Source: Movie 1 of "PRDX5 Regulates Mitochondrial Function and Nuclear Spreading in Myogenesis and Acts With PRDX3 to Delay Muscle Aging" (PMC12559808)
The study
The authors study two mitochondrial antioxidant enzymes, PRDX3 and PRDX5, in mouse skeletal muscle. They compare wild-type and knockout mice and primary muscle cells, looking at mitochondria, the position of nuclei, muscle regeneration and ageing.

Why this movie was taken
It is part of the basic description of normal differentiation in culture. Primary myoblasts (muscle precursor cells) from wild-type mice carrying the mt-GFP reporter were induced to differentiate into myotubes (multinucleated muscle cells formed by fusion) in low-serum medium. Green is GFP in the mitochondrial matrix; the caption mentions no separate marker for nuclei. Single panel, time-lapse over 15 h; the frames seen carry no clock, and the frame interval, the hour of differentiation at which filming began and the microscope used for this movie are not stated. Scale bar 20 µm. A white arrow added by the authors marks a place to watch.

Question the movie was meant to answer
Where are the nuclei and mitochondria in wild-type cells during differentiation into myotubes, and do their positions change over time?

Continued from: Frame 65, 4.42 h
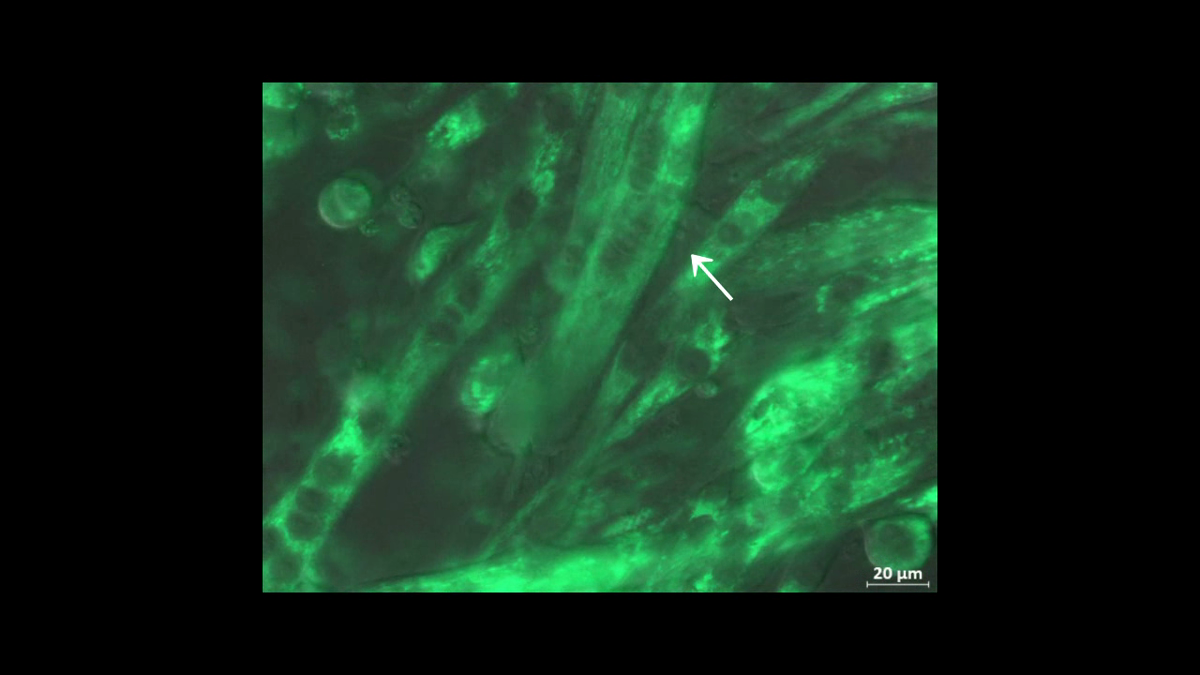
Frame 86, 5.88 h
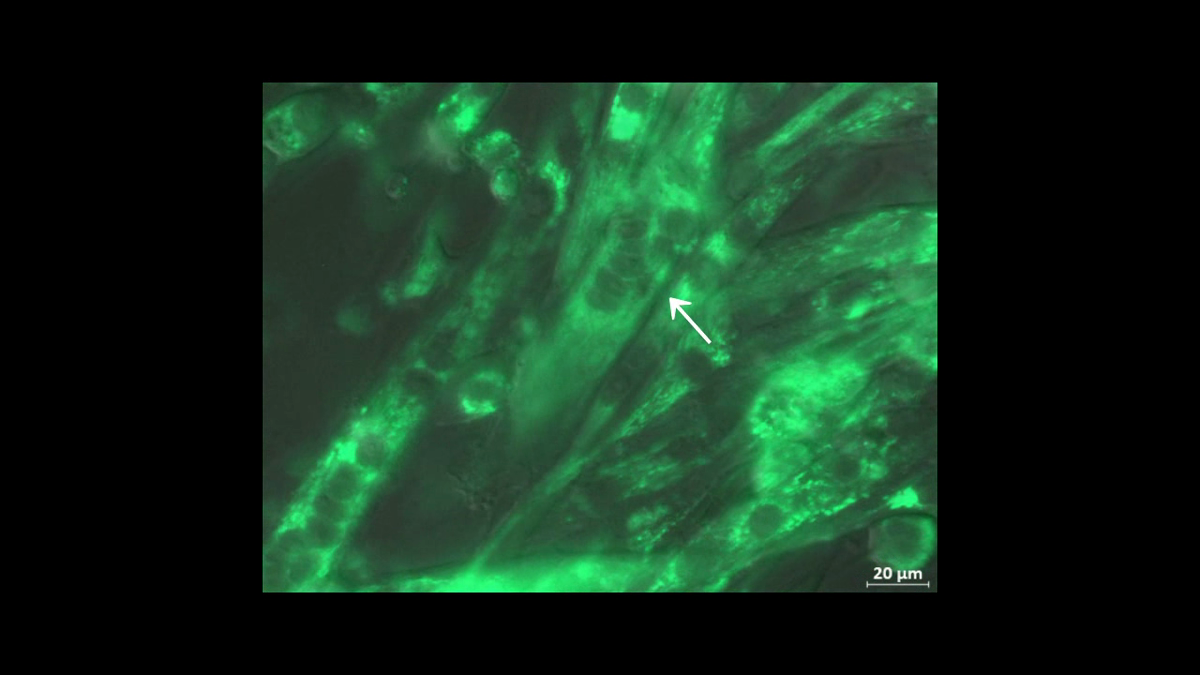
In the thick myotube, the presumed nuclei keep travelling toward its blunt end, now more clearly as a group inside a tube whose tip does not advance. The leading gap moves about 10 µm, mostly before 5.4 h, then nearly stops, and closely packed gaps follow it with thin mitochondrial partitions between them. A second row alongside advances about as far or farther. Because the tip stays put, whole-myotube sliding becomes less likely, unless the haze at the tip belongs to the overlapping cell; the nearly fixed large rounded cell argues against stage drift. Mitochondria remain as a cap and side rims around the leading gap, so nuclei and organelles may be carried together by microtubule motors or local cytoplasmic flow; the frames cannot separate these.

In the left tube-shaped myotube, the row shifts only a few micrometres, but two upper gaps travel as a pair about 20 µm toward it, while the bright mitochondrial cluster beside the row moves only about 4 µm. Two presumed nuclei thus approach the others past nearly stationary mitochondria, so my view of this cell as nearly stationary needs softening. The broad upper cell also slides toward the thick myotube and overlaps it; fusion is not shown.

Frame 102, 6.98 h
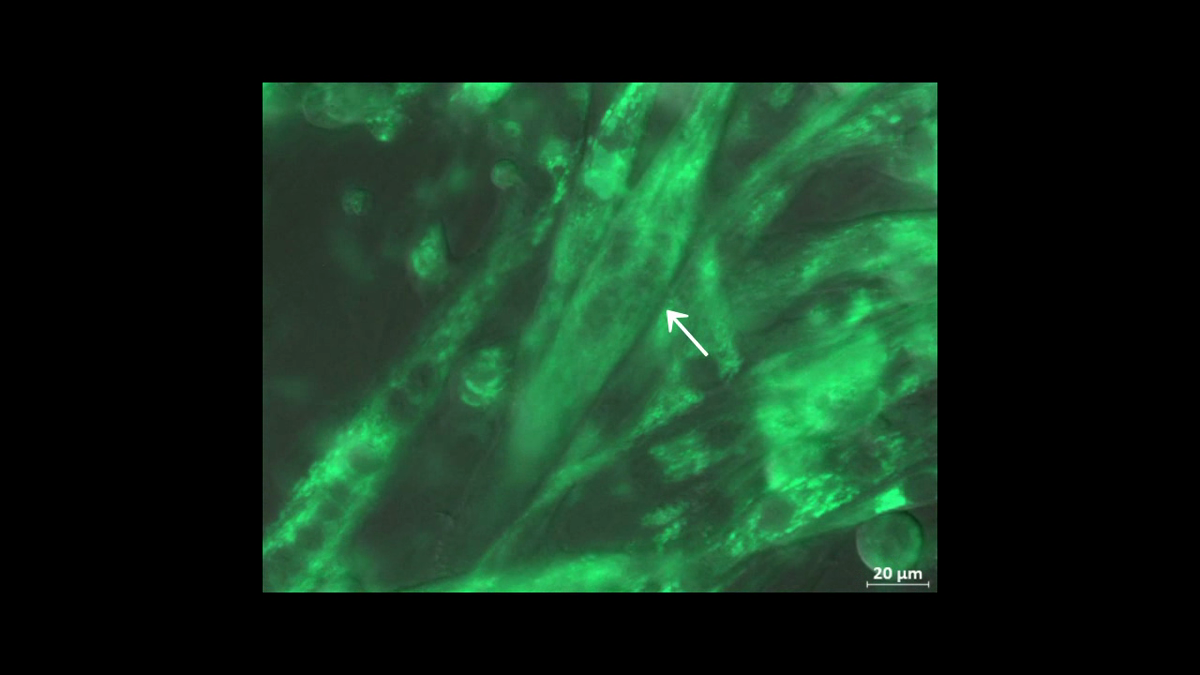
The thick myotube appears to lengthen and straighten as its two rows of presumed nuclei draw into one crowded group. The leading gap creeps only about 6 µm toward the blunt end. In the second row, a large gap with a bright mitochondrial cap bulges from the myotube's side until 6.43 h; by 6.64 h that bulge is gone and smaller gaps lie nearer the axis. Nuclei may have been squeezed inward as the myotube tightened or aligned by microtubule motors, although blur prevents tracking each one.

The diffuse tip also advances, perhaps by 10 µm, mostly after 6.4 h, so my argument from a fixed tip no longer applies: extension could carry the nuclei.

Beside it, the upper cell slides about 15 µm with its bright mitochondrial cluster and adjacent gap together, again favouring whole-cell movement. The boundary between the two cells sharpens, which argues against completed fusion there. In the left myotube, the row of gaps persists while its compact mitochondrial cluster becomes more spread out, partly through focus.

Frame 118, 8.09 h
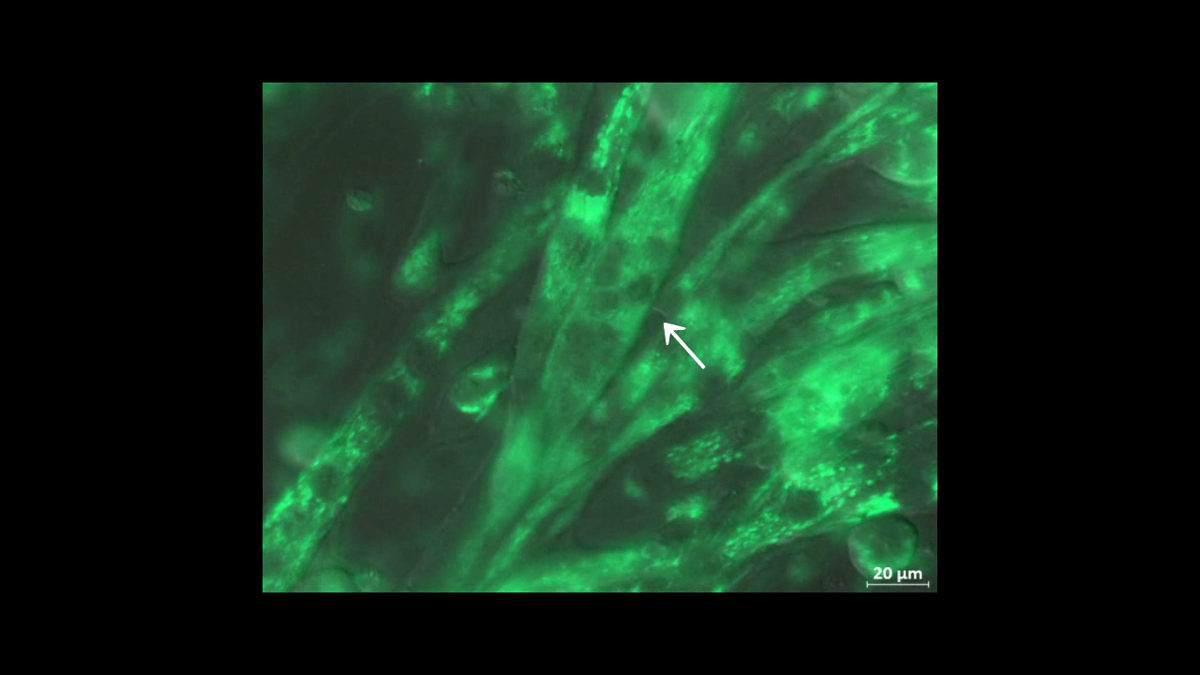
The thick myotube seems to be spacing out its crowded presumed nuclei, with mitochondria coming to lie between them. A dense mitochondrial patch behind the leading gaps moves roughly 12 µm toward the lower end between about 7.2 and 7.5 h, then creeps on. By 8.09 h a mitochondrial bridge separates a large, dim area ahead, perhaps several overlapping nuclei, from smaller gaps behind. Those rear gaps show clearly only from about 7.7 h, so refocusing may contribute. Microtubule motors could separate the nuclei, but stretching of the myotube would do the same: the fluorescence beyond its end now tapers toward the lower myotube, unless that taper belongs to the overlapping neighbour.

That neighbour slides another 12 µm or so, its compact mitochondrial cluster still pressed against the adjacent gap, and the border with the thick myotube remains visible, so fusion is still unsupported.

In the left myotube, two closely set upper gaps come to be separated by mitochondria, as the lower mitochondrial cluster becomes patchier. The large rounded cell shifts only about 2 µm, so drift explains little.

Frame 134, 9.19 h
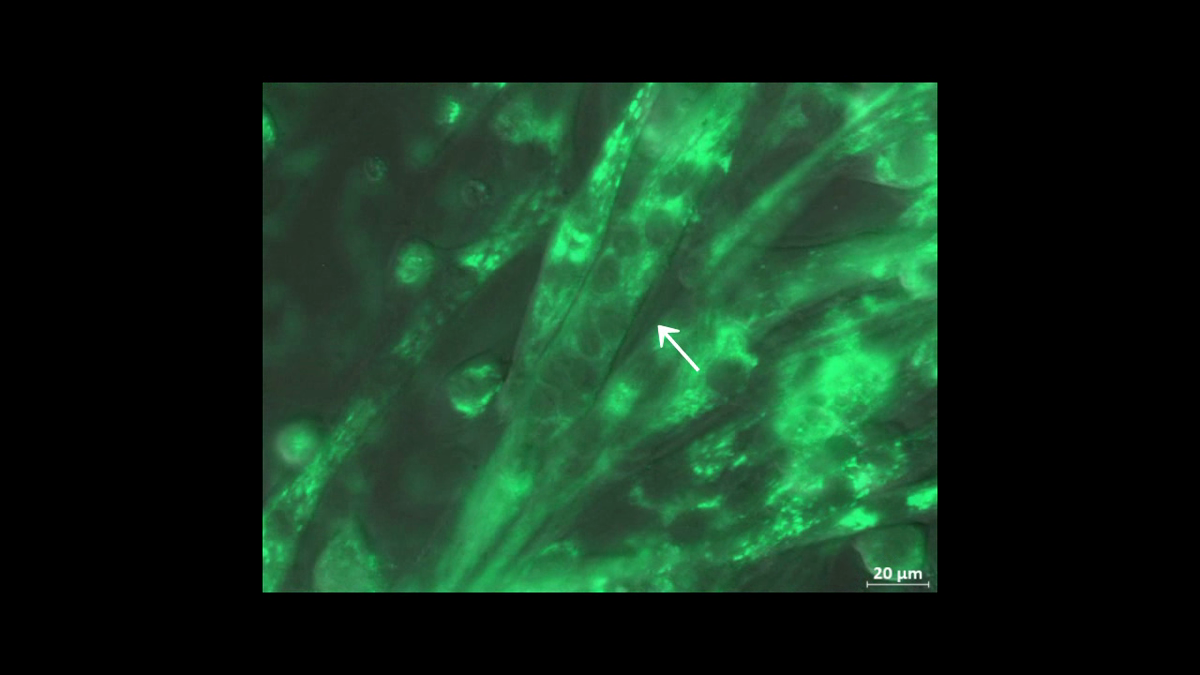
The thick myotube now holds an extended chain of presumed nuclei, the best evidence yet for many nuclei in shared cytoplasm. By 9.19 h, mitochondria frame many closely packed oval gaps over roughly 80 µm, with bright bridges between some upper ones and thin partitions lower down. The upper gaps, traceable from about 8.4–8.6 h, shift only a few micrometres, while the lower group reaches farther into the tapered end. The earlier large, dim area resolves into several gaps, supporting overlapping nuclei. Microtubule motors or myotube stretching could spread them, though sharper focus exaggerates the apparent increase.

The overlapping neighbour slides another 12 µm or so. Its compact mitochondrial cluster opens into lobes from about 8.6 h, but the border persists, so fusion remains unsupported.

In the left myotube, mitochondrial patches and an intervening gap move roughly 15–25 µm toward its upper end as its lower part narrows. This joint movement fits whole-myotube sliding or stretching; the nearby large rounded cell barely moves, excluding drift.

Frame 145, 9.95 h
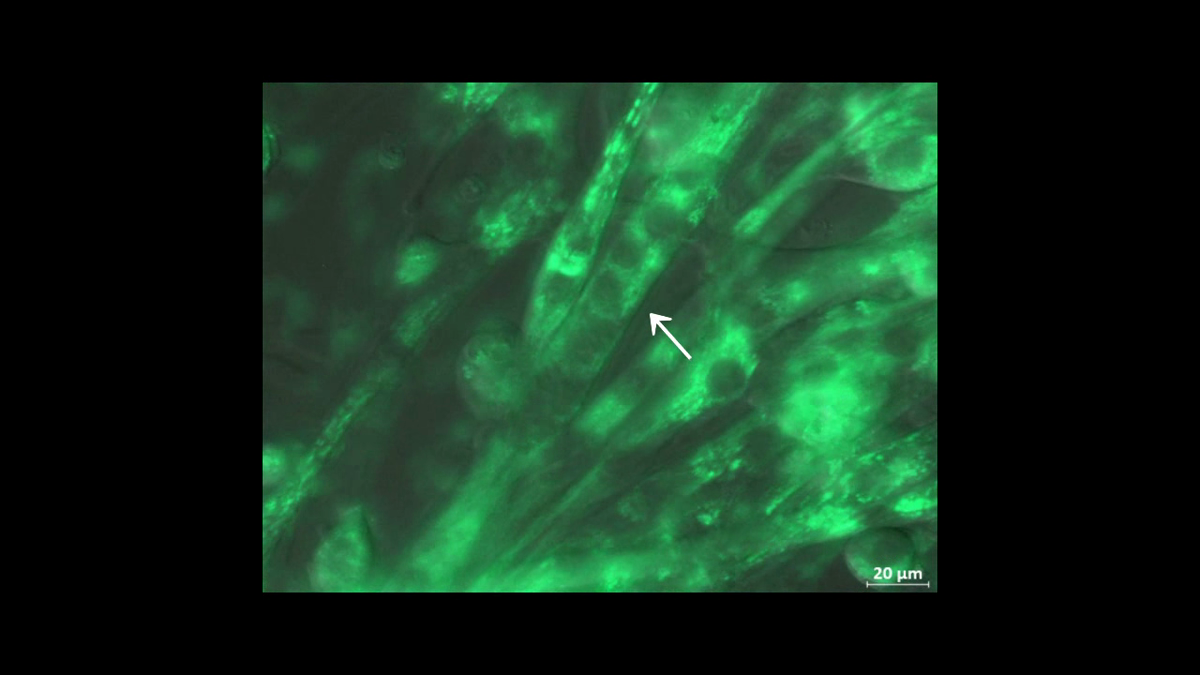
The upper part of the thick myotube now looks like an ordered file of presumed nuclei with mitochondria packed between and beside them. Three clear gaps lie about 14 µm apart where they were more staggered and crowded, each having shifted by roughly 4–6 µm if I match them correctly. Nuclear spacing by motors or narrowing of the myotube would fit. The crowded lower gaps fade out of focus, so their loss is not evidence that nuclei left.

In the overlapping neighbour, the bright mitochondrial cluster moves about 7 µm toward the cell's lower end and compacts, leaving one gap on each side, so this cell may also hold more than one nucleus. The dark border persists.

The rounded cell touching the myotubes loses its mitochondrial rim from about 9.47 h and looks broader, through spreading or defocus, so it no longer serves as a drift reference. The ringed gap beside the arrow stays within 2–3 µm. The brightest cell's two lobes become one rounded mass, mostly after 9.82 h; rounding or overlap would explain this, and fusion is not shown.

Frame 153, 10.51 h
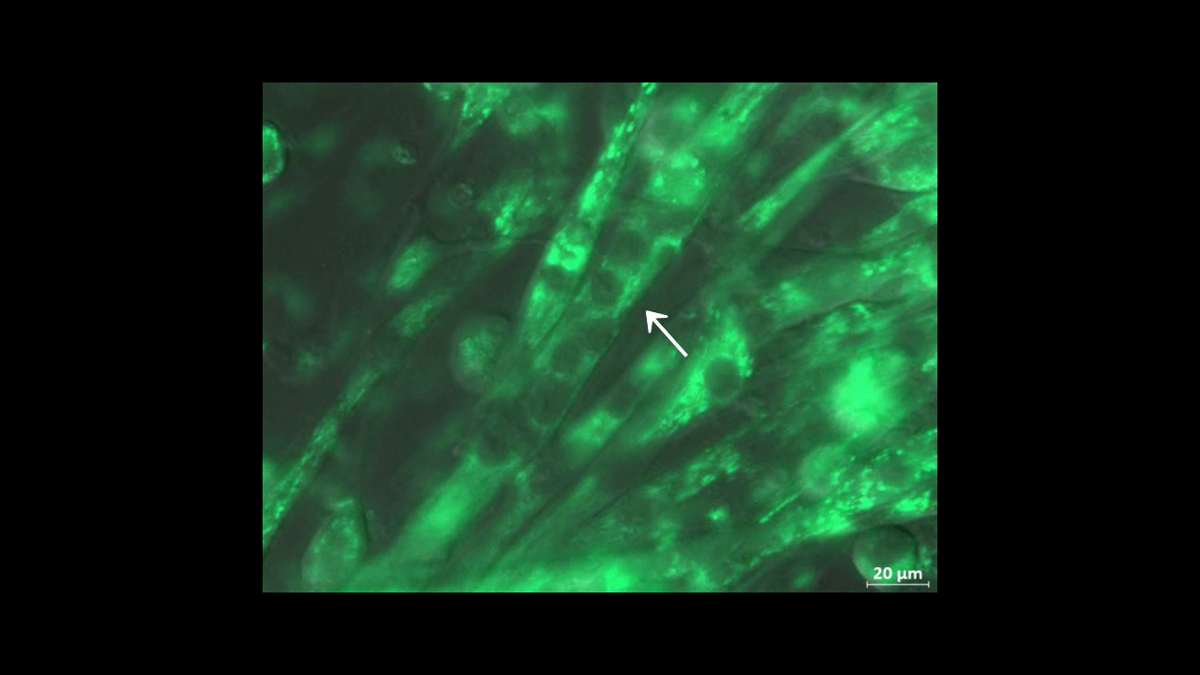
The brightest cell contracts into a compact body, pulling its mitochondria together. Its broad, hazy mass, roughly 30 µm wide, narrows to about 20 µm, and its centre shifts some 12 µm away from the ringed nucleus, mostly between 10.23 and 10.44 h. The ringed gap moves no more than 2 µm, so drift is excluded. Loss of adhesion and actomyosin contraction would fit, as would early death; the body stays blurred, so its brightness cannot be read as more mitochondria. A second rounded cell and granular mitochondria beneath become visible, supporting my earlier view that cells overlapped here rather than fused.

In the thick myotube, the two clear middle gaps hold their places within about 3 µm, still bordered by mitochondria. Lower gaps return with focus, which supports their having been hidden, and the file of presumed nuclei extends again toward the tapered end. The uppermost gap becomes unclear beside a rounded mitochondrial mass, perhaps an overlapping cell or another perinuclear cluster. The neighbour's cluster moves back about 4 µm with its adjacent gap.

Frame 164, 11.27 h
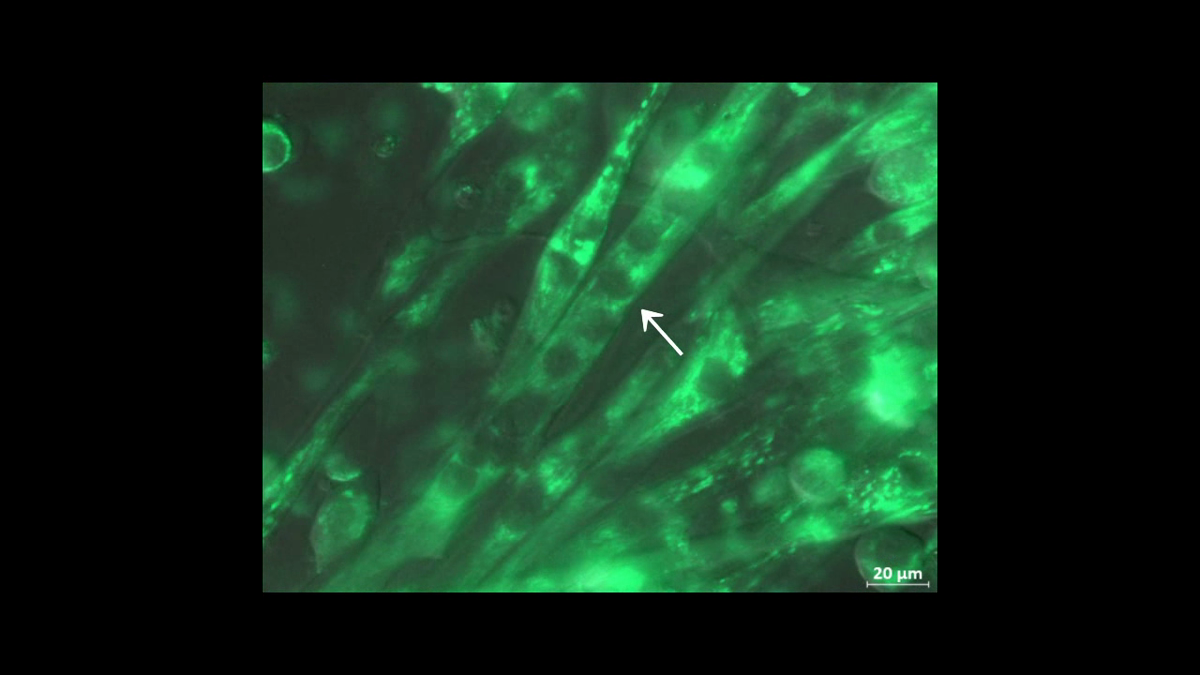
The thick myotube's presumed nuclei now form a spaced file along its axis and begin to spread toward both ends. The uppermost traceable gap shifts about 5–6 µm toward the upper end and the next about 4 µm, while the gap by the arrow moves only about 2 µm and a lower one about 3 µm the other way, so the same five gaps lengthen their file from roughly 54 to 63 µm. Mitochondria pack between them, and a lower gap gains a clear rim by 10.78 h, partly through focus. Because the shifts differ in size and direction, uniform sliding of the myotube is unlikely, but motor-driven spacing and local stretching both remain possible.

In the overlapping neighbour, the mitochondrial cluster creeps about 4 µm toward the upper end. On the myotube's other side, in the cell next to the ringed nucleus, a compact mitochondrial cluster travels about 15 µm toward that cell's lower end, mostly after 10.9 h, probably as the cell slides or reorganises.

The rounded cell touching the myotubes fades between 10.51 and 10.78 h, leaving a small granular remnant. Death with loss of its contents or detachment fits, so I revise my spreading reading. The brightest cell keeps moving, about 10 µm farther from the ringed nucleus, which shifts only about 2 µm; mitochondria still cap that nucleus.

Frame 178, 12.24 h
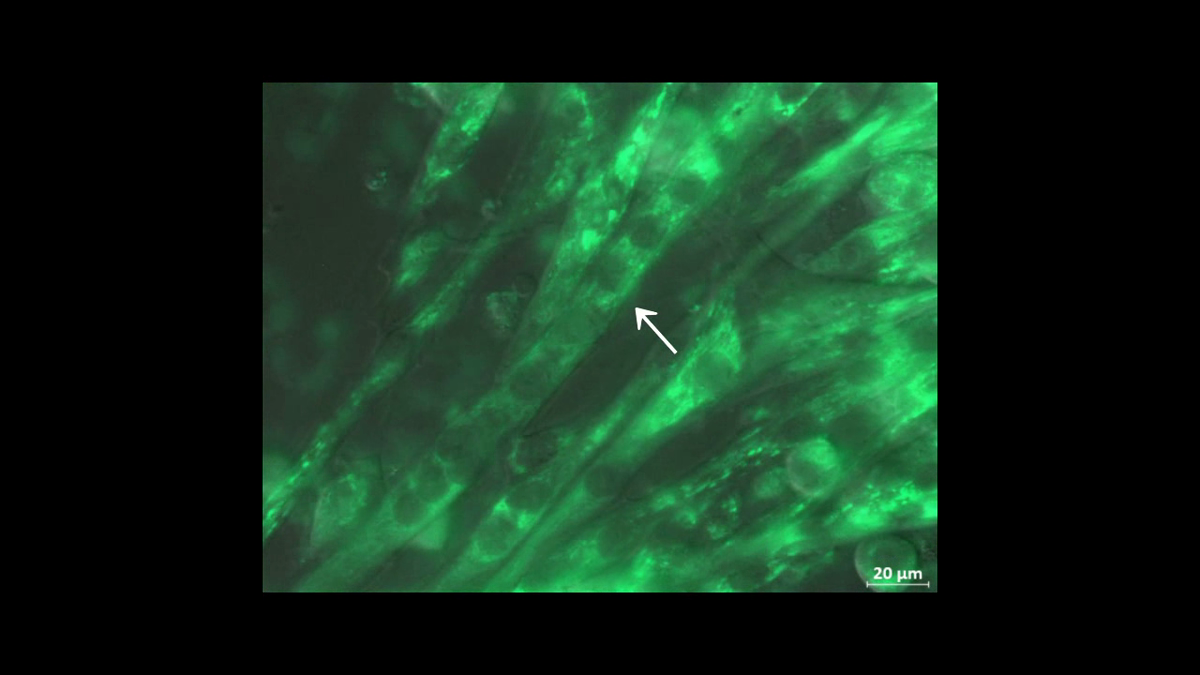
The thick myotube lengthens its file of presumed nuclei toward both ends while the middle holds. The two gaps by the arrow stay within about 3 µm, still framed by mitochondria. A lower gap, if matched correctly through blur, travels about 12 µm toward the tapered end. Above them, another gap becomes clear from about 11.7 h, capped by a compact mitochondrial cluster as an overlying haze draws aside; it lies about 6 µm farther up than the dim gap seen there before, so an existing nucleus was probably both uncovered and moved. From this gap to the lower one the file now spans about 80 µm. Opposite movements around a fixed middle fit local stretching or motor-driven spacing better than uniform sliding.

Past the tapered end, mitochondria now appear continuous with further gap-containing cytoplasm. Extension, overlap or fusion could produce this, and refocusing contributes. Beside it, the cluster that was travelling down along the myotube comes to lie as a bridge between paired gaps in the lower myotube.

The overlapping neighbour's cluster moves another 6 µm toward the upper end between 11.41 and 11.61 h, then fragments as mitochondria outline a gap above it. Part of the border remains visible, so fusion is unsupported. The brightest cell loses its compact form near the field's edge, by spreading, detaching or leaving, so I no longer favour steady contraction.

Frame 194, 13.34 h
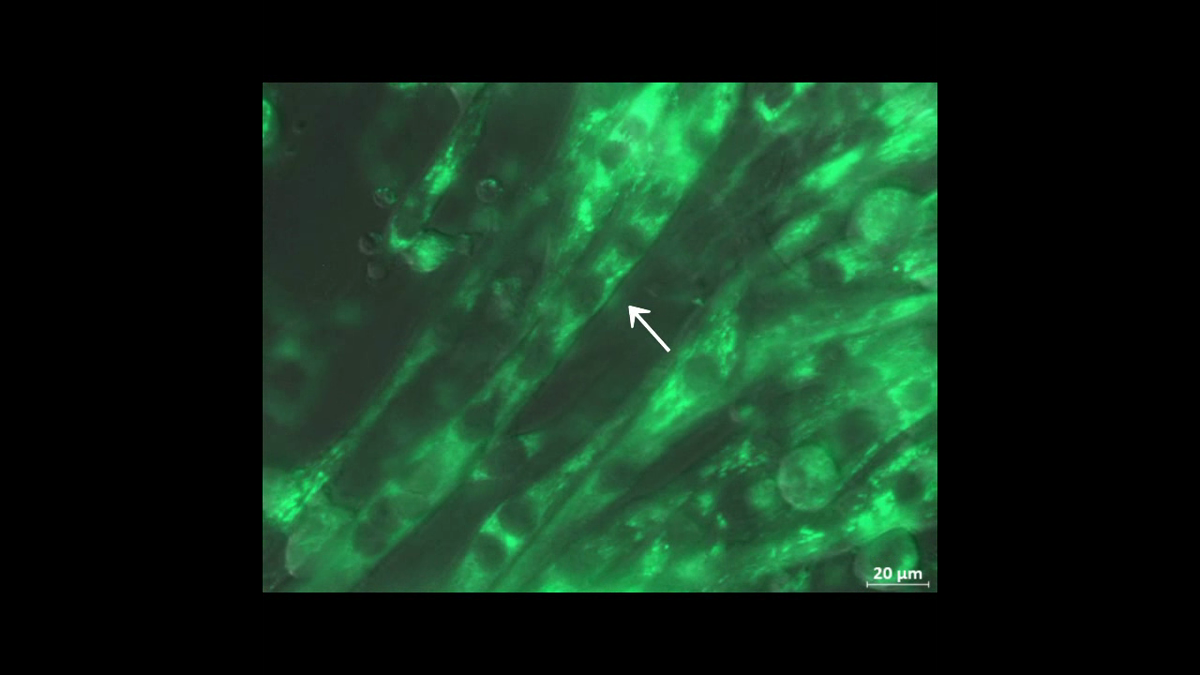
The thick myotube narrows while its presumed nuclei spread into a single file. The two upper gaps shift about 5–9 µm toward the tapered end. Below them the broad, crowded stretch becomes a slender tube, with gaps roughly 25 µm apart and mitochondria packed between them. Past the tapered end, a gap pair travels about 10–15 µm the same way, mostly before 12.6 h. The larger displacement farther down fits axial stretching, though microtubule motors could add to it, and refocusing sharpens the edges. Mitochondria still look continuous across this roughly 120 µm, favouring shared cytoplasm over overlap without proving fusion.

The paired gaps in the lower myotube keep their mitochondrial bridge while shifting together about 5 µm.

Near the right-hand rounded cell, two mitochondrial bands shorten to about 20 µm or less, probably through process retraction. Beside them, a gap moves about 7 µm with dense mitochondria kept on the side it moves toward, favouring whole-cell movement. The upper-left spindle cell reaches a fluorescent patch by 12.8 h; fusion is not shown.

